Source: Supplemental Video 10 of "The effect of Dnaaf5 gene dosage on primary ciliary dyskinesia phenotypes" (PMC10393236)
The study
The authors made C57BL/6 mice with different combinations of Dnaaf5 alleles by CRISPR-Cas9. Dnaaf5 encodes a cytoplasmic factor needed to assemble the dynein motors of motile cilia and flagella. They compare cilia and sperm across tissues and genotypes.

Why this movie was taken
It is one of three sperm tracing movies, one per genotype (WT/WT, WT/MIS, MIS/MIS). This one shows sperm from the cauda epididymis of a MIS/MIS male, with two copies of a missense allele (C498F) modelled on a patient variant. It is a single field recorded by computer-assisted sperm analysis on a Hamilton-Thorne system. Sperm appear bright on a dark background; the red and yellow marks, blue rectangle and company logo are overlays. The paper does not explain the colour code, and does not state the frame interval, scale or whether this sample was treated to induce capacitation.

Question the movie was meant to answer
How do sperm of this genotype behave when tracked by the software: do they move, what fraction, and along what paths?

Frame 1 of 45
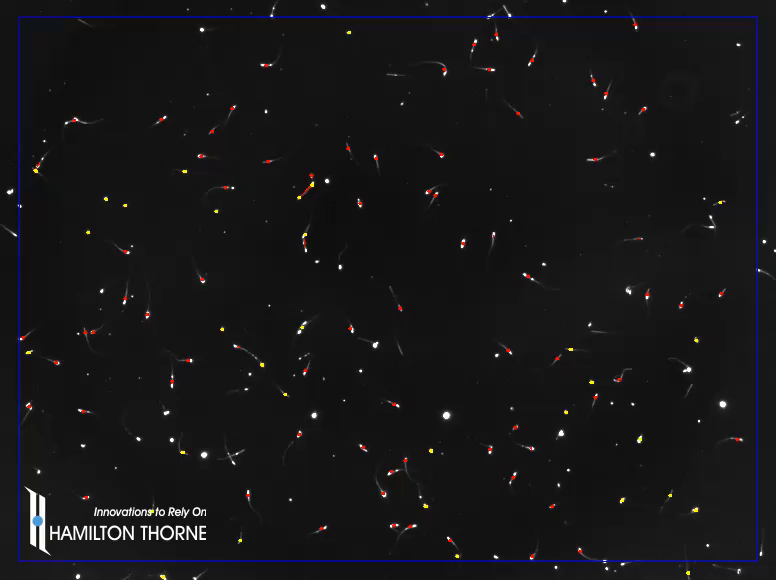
These are mature mouse sperm from the cauda epididymis, each with a DNA-packed head, a mitochondria-rich midpiece and a long flagellum. Normally, ATP-driven dynein arms slide the microtubule doublets of the 9+2 axoneme past one another. Regulated in space and time, that sliding becomes travelling bends that push the cell forward. DNAAF5 acts earlier, helping to preassemble dynein complexes in the cytoplasm of developing male germ cells. Mature sperm have shed most of their cytoplasm and are largely silent in protein synthesis, so they should be unable to replace motors they failed to load. The movie therefore asks whether two C498F alleles leave enough working dynein to swim.

Here the sperm lie dispersed and point in many directions, so crowding should not hold most of them back. Many have a visible head and tail, so the mutation has not prevented flagella from forming, although this view cannot show whether dynein arms are present. Most visible tails are straight or gently curved, and a few bend strongly, but a bend in one frame could be a beat or a fixed posture. Headless tail pieces and round bodies, probably debris or other cells, lie among them. In the companion WT/WT and WT/MIS recordings the software draws long, wavy sperm paths from the very first frame. Here nearly all its marks are compact spots, which already hints that these sperm hardly travel, although one frame cannot show the cells themselves moving or staying still.

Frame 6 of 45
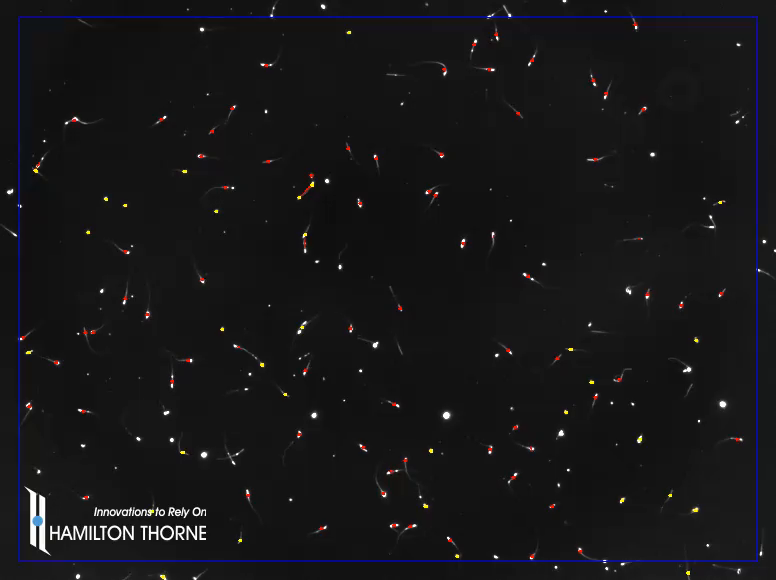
Almost the whole population stays immotile over this interval, and no sperm swims. Heads hold their positions, and nearly all visible tails keep the same shape, including the strongly curved ones. This supports reading most bends in the first frame as fixed postures rather than beats caught midway. In the companion WT/WT recording, if its frame spacing is the same, five frames are enough for beating flagella to change shape and for swimmers to advance most of a head length, so the interval should not be too brief to reveal a normal beat. Round bodies also stay put, so no fluid flow is masking or mimicking swimming.

One sperm near the centre is the clearest exception: its head shifts by less than its own length and turns by roughly 30 degrees, and its faint flagellum swings with it, without carrying it away. About half a dozen others rock more subtly, by a small fraction of a head length, while the round bodies among them do not. Some residual dynein activity could cause such twitches, but so could passive rocking of a partly tethered cell.

Stillness across so many well-separated cells fits flagella whose dynein arms are too few or too poorly assembled to drive bending. Lack of ATP, cell death or sticking to the glass could look the same. The tracking marks do not lengthen, which fits paths drawn for the whole recording.

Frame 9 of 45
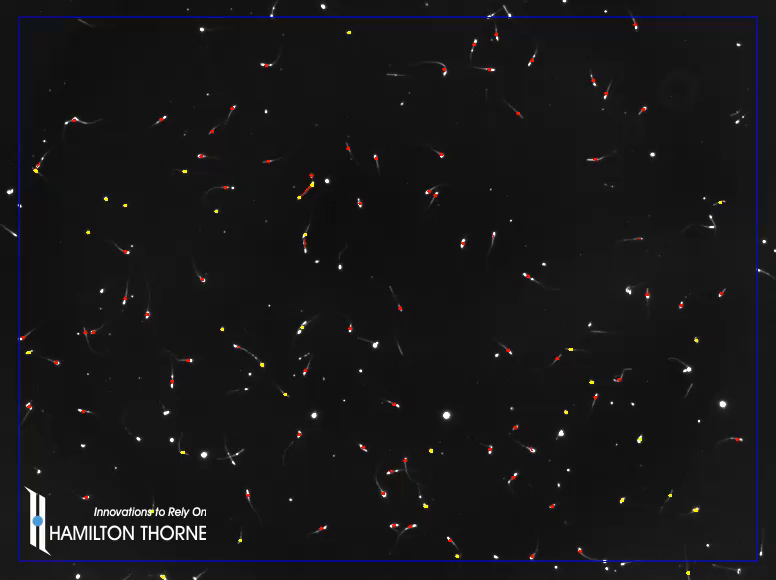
The population remains immotile: no sperm swims forward, and most visible flagella, straight or hooked, keep their earlier shapes. A second interval without a travelling bend strengthens the reading that these are fixed postures. Flagella in the companion WT/WT recording reshape visibly over the same few frames, so a normal beat should not be hidden, though a very slow one could be.

The sperm near the centre finishes its turn within about one frame and then holds the new pose, so it made a single pivot rather than a rhythmic beat. The main event is in another sperm, below and to one side of it: its head swings about 15 degrees one way, then about 30 degrees back the other way, with the adjoining midpiece following, while the cell stays where it is. A few more heads rock slightly in place. Such movements could reflect a few working dynein arms producing weak, uncoordinated bending, and the reversal makes steady drift an unlikely cause, but passive rocking of a cell tethered at one point remains possible. None amounts to propulsion. Stillness alone still cannot separate a dynein assembly defect from dead or energy-depleted cells; that would need viability, ATP or axoneme data.

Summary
A sperm swims when ATP-driven dynein arms slide the doublets of its axoneme and that sliding becomes travelling bends. DNAAF5 helps assemble those motors in the cytoplasm of developing germ cells, so mature sperm should be unable to make good a shortage. In frame 1, dozens of MIS/MIS sperm lie well separated, and many have a visible head and flagellum, so the tail was built despite the mutation. From frame 1 to 6, nearly all heads stay in place and the straight, curved or hooked tails keep their shapes; one sperm near the centre pivots by roughly 30 degrees and about half a dozen rock faintly. From frame 6 to 9 the central cell settles, while a second sperm swings its head one way and then back by about 30 degrees without travelling. Through frame 45 no sperm swims, although some keep fidgeting in place. In the companion WT/WT and WT/MIS recordings many sperm beat and trace long paths in the same number of frames. The contrast fits flagella with too little working dynein to bend, although the movie does not show dynein. In flies, loss of the DNAAF5 homologue likewise leaves sperm that form but do not move and lack dynein arms (PMC4168999). Elapsed time is unknown.

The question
The movie answers for this one field: the fraction swimming progressively is zero across all 45 frames. The sperm do not move away from their places; the largest true shift of a head is about half a head length, and it reverses. Of 66 tracked objects bright enough to measure, roughly 13 to 18 visibly rock or turn in place at some point, depending on the cut-off, so "immotile" means no propulsion rather than perfect stillness. Passive rocking could expland to most of these. The sperm trace essentially no paths: nearly all marks are compact, and the elongated one left of centre lies between two objects that stay fixed throughout, so it records no swimming. In the WT/WT and WT/MIS fields dozens of marks are long and wavy, yet the WT/WT field also holds many stationary sperm, so stillness of a single cell is not specific to the mutation; the absence of any swimmer is what stands out. One field cannot establish the cause: dead, energy-depleted or stuck sperm would look similar.

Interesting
1. Several flagella hold a strong bend to the end of the recording. Bent tails may reflect abnormal axonemes, osmotic swelling or adhesion. I am confident of the fixed shapes but not of the cause. Electron microscopy, varied osmolarity and wild-type controls would help separate these.

2. Some tails appear to lack heads. Fragile head-tail junctions or handling damage could explain this, but so could heads out of focus. My confidence is low. Counting stained heads and tails in gently prepared samples of each genotype would test it. Tail length is also worth measuring, since men with mutations in other dynein assembly factors have shortened sperm flagella (PMC7909641).

3. A minority of sperm rock without advancing. The second sperm reverses direction within a few frames, whereas the central one pivots once and stops. They could retain a few working motors, which would mean the missense allele leaves uneven residual dynein assembly between cells. This is a guess. High-speed imaging with a viability dye, beside killed sperm, would separate active twitching from rocking. Supplying ATP to demembranated sperm would test whether the axoneme itself can beat, and dynein immunostaining would show whether the motors are present.

